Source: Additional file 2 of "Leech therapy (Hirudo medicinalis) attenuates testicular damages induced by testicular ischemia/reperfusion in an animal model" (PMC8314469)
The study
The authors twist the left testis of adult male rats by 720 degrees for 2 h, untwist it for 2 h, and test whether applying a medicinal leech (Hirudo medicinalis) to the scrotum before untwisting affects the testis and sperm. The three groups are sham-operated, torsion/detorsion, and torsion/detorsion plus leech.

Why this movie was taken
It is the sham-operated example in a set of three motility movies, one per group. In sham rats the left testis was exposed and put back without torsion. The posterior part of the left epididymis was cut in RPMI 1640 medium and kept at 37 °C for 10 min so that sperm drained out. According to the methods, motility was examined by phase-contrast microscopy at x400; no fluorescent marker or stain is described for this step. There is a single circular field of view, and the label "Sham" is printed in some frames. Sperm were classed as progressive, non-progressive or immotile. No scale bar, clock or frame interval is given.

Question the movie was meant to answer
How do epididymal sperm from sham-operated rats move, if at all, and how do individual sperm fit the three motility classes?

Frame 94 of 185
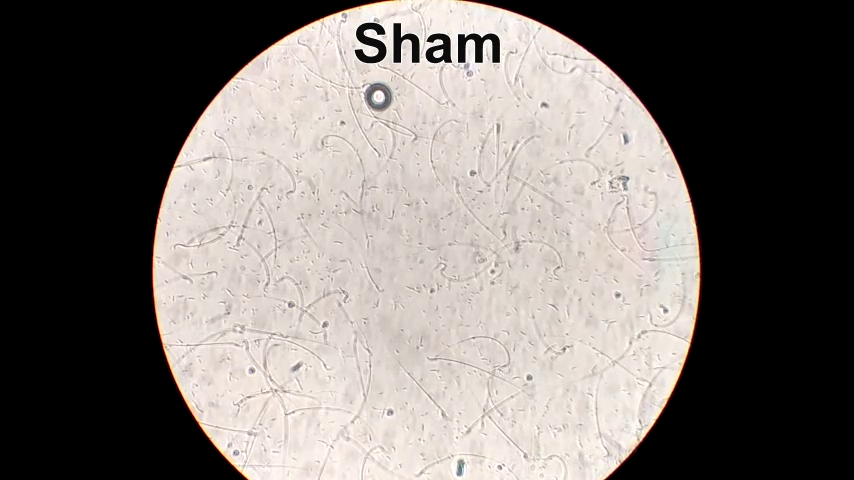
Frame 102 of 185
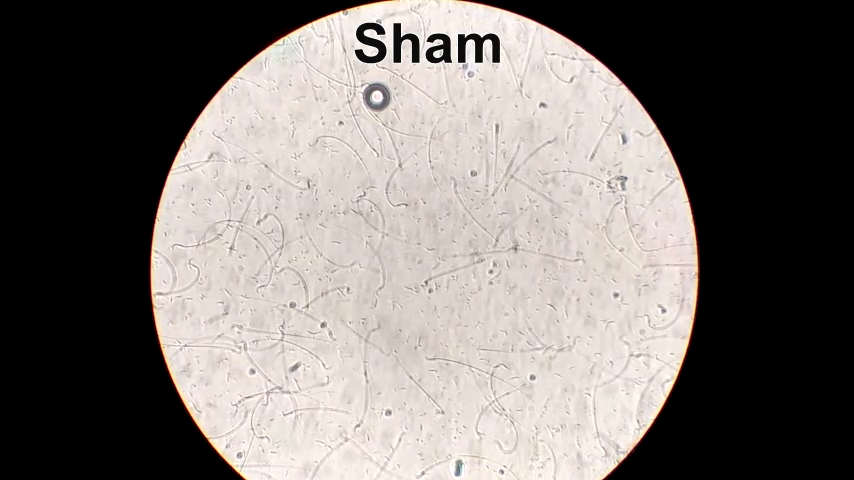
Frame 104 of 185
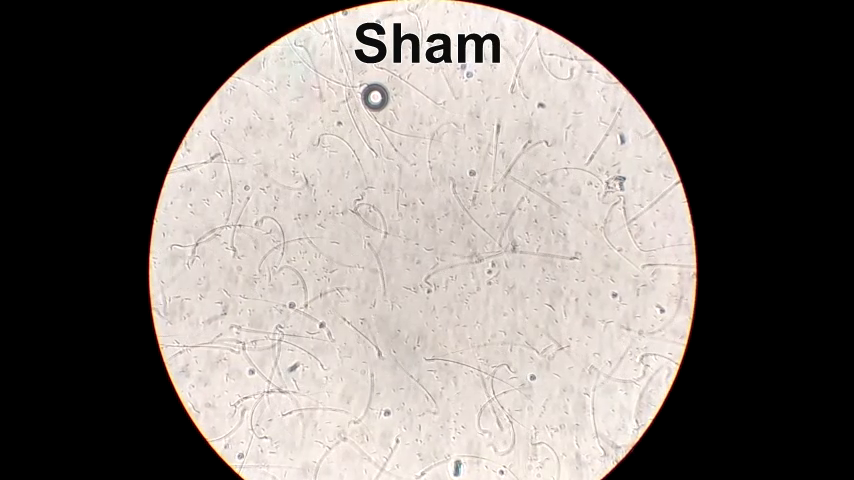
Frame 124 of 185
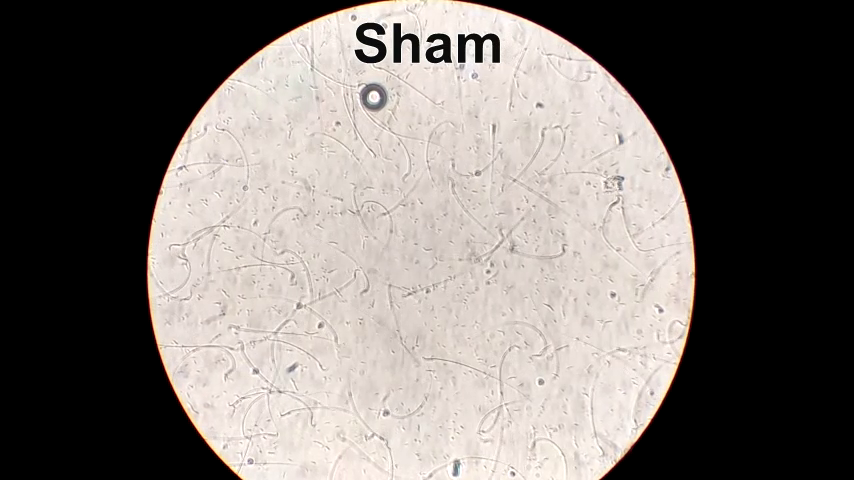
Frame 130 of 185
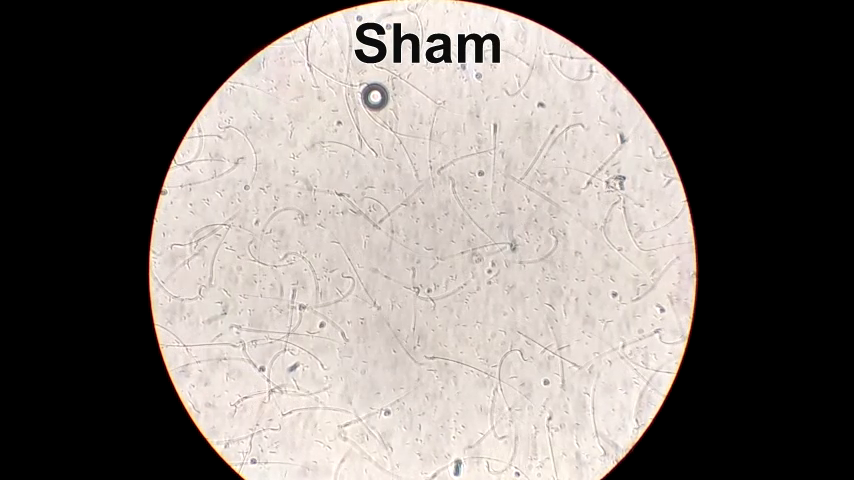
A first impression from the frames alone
A cell written off as swinging in place is probably a slow progressive sperm. Seen: this sperm's head lies beside the small clump at about frames 90-116. It reaches the head-held cell's flagellum by about 130-150 and is clearly beyond it by 172-185. The total gain is roughly one visible flagellar length. Note 17 demoted it because its head stepped back between 155 and 159, but on the longer baseline that step is an oscillation on a steady advance. Inference: bend-related back-swing can mask net progress, so short windows move real swimmers into the non-progressive class. Drift runs the same way and could supply around half of the gain, so some active thrust is likely but not proven.

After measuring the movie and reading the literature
Swinging rat sperm creeps forward, partly drifting
One rat sperm whose head swings back and forth as if going nowhere does gain ground over several beats, but much of that gain is the sperm turning and part may be the liquid carrying it along.

What cannot be settled comes first. The movie gives no clock, no scale and no measure of drift at the sperm's own depth, and the authors never say how they scored this cell. Thrust and misclassification are therefore inferred, not shown.

The first reader saw a sperm enter from the left edge, swing its head back and forth, and still end up beyond the flagellum of a cell held by its head. That is real for this one chosen cell. I aligned the movie on stuck debris and followed the sperm frame by frame. Its appearance is continuous apart from a few crossings, and from frame 124 a dark spot on its flagellum stays about 66 px behind the extended head.

The head swings with an SD of about 10 px horizontally and 6 px vertically, yet from frame 86 to 185 gains about 12 px right and 43 px up. Extended positions rise at 7 of 7 steps and bent positions at 5 of 6. The head-held control does not move. Along the net direction, 30% of 11-frame windows show no gain, 9% of 22-frame windows, and none from 44 frames. The back-step at 155-159 lies inside one swing. The gain is smaller than the visible flagellar length claimed.

The case for swimming is weaker. Loose particles nearby drift right at about 0.2-0.5 px/frame with little vertical motion. Drift cannot make the upward gain but can supply most of the spot's rightward motion. Late in the movie it takes axial speed from about 0.5 to about 0.3 px/frame, close to the reader's half. The sperm also turns by about 34 degrees, and the head climbs nearly twice as fast as the spot. After drift removal, gain along the body axis is unsteady: 40% of 22-frame and 12% of 66-frame windows show none. By my extrapolation the corrected axial advance may be only 3-14 px. 'Slow, turning, weakly progressive' fits best (0.6); turning with little progress remains a serious rival (0.25).

In the torsion movie one further sperm swings while both matched phases advance about 27-28 px in 180 frames; there 41 of 50 particle tracks are stuck and the 4 movers go the opposite way. No cell was tracked in the leech movie, and no movie was counted for such cells.

The passages and figures I opened in the source paper give only group percentages. Dependence of sperm class on tracking time and measure is published (PMC6613345), as are non-progressive and progressive components within mouse sperm paths (PMC4354980). What is left is an ordinary measuring caution illustrated by two rat sperm.

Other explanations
(1) Mostly reorientation about the rear flagellum, possibly tethered beyond the field edge, with little true progress. For: the spot gains about half as much height as the head; the axis turns about 34 degrees; drift-corrected axial gain is small and unsteady. Against: the spot itself moves about 18 px right and 10 px up in frames 146-185 (though the rightward part may be drift), and the head gained about 30 px in x between frames 56 and 94, of which about 14 px could be drift. Likelihood 0.25.
(2) Drift alone. For: the spot's x-speed matches drift. Against: the head and spot also move up, across the drift. Likelihood 0.1.
(3) Two sperm linked. Against: continuous appearance and constant spot-to-head length late on. For: another sperm's head overlaps it in frames 104-138 and the spot is absent before 124. Likelihood 0.05.
(4) Camera motion: excluded by stuck debris and the head-held cell.

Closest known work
PMC6613345 (opened in passages) is nearest: human sperm flagellar tracking. It says straight-line velocity depends strongly on tracking time, that other measures can call twitching or buffeted cells progressive, and proposes track centroid speed. Same: the class depends on measure and track length. Differs: human cells, circular paths and false positives.
PMC4354980 (opened in passages): mouse sperm; linear paths alternate laterally biased episodes, each with a non-progressive then a progressive component, synchronised with the beat; non-rolling sperm circle. Differs: high-speed mouse imaging, no WHO classes.
PMC7692530 (abstract opening only): donkey CASA frame rate and chamber effects.
Left as new: only two rat examples, one per movie, in which head back-swing hides slow net gain in short views.

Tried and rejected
Automatic spot tracking failed in frames 129-136 (weak response, jumps), so frames 143-185 were fitted. The automatic topmost-point tracker in T.D jumped between the head and a crossing flagellum; its -0.19 px/frame slope and window fractions (still 0.17 without gain at 88 frames) were rejected as tracker jumps, and matched phases were read by eye from a check. The T.D swinging-in-place control also had component jumps (slope -0.035 px/frame) and is only indicative. Autocorrelation gave only a weak peak (0.15 at lag 10), so the beat period of about 10-14 frames is by eye. Not run: a count of slow swinging cells per movie, repeat head reading by a second person, and tracking in TDL. Not possible: drift at the sperm's depth, speed in micrometres per second. The statement that drift runs the same way is only half right: it fits the rightward part, not the larger upward part.

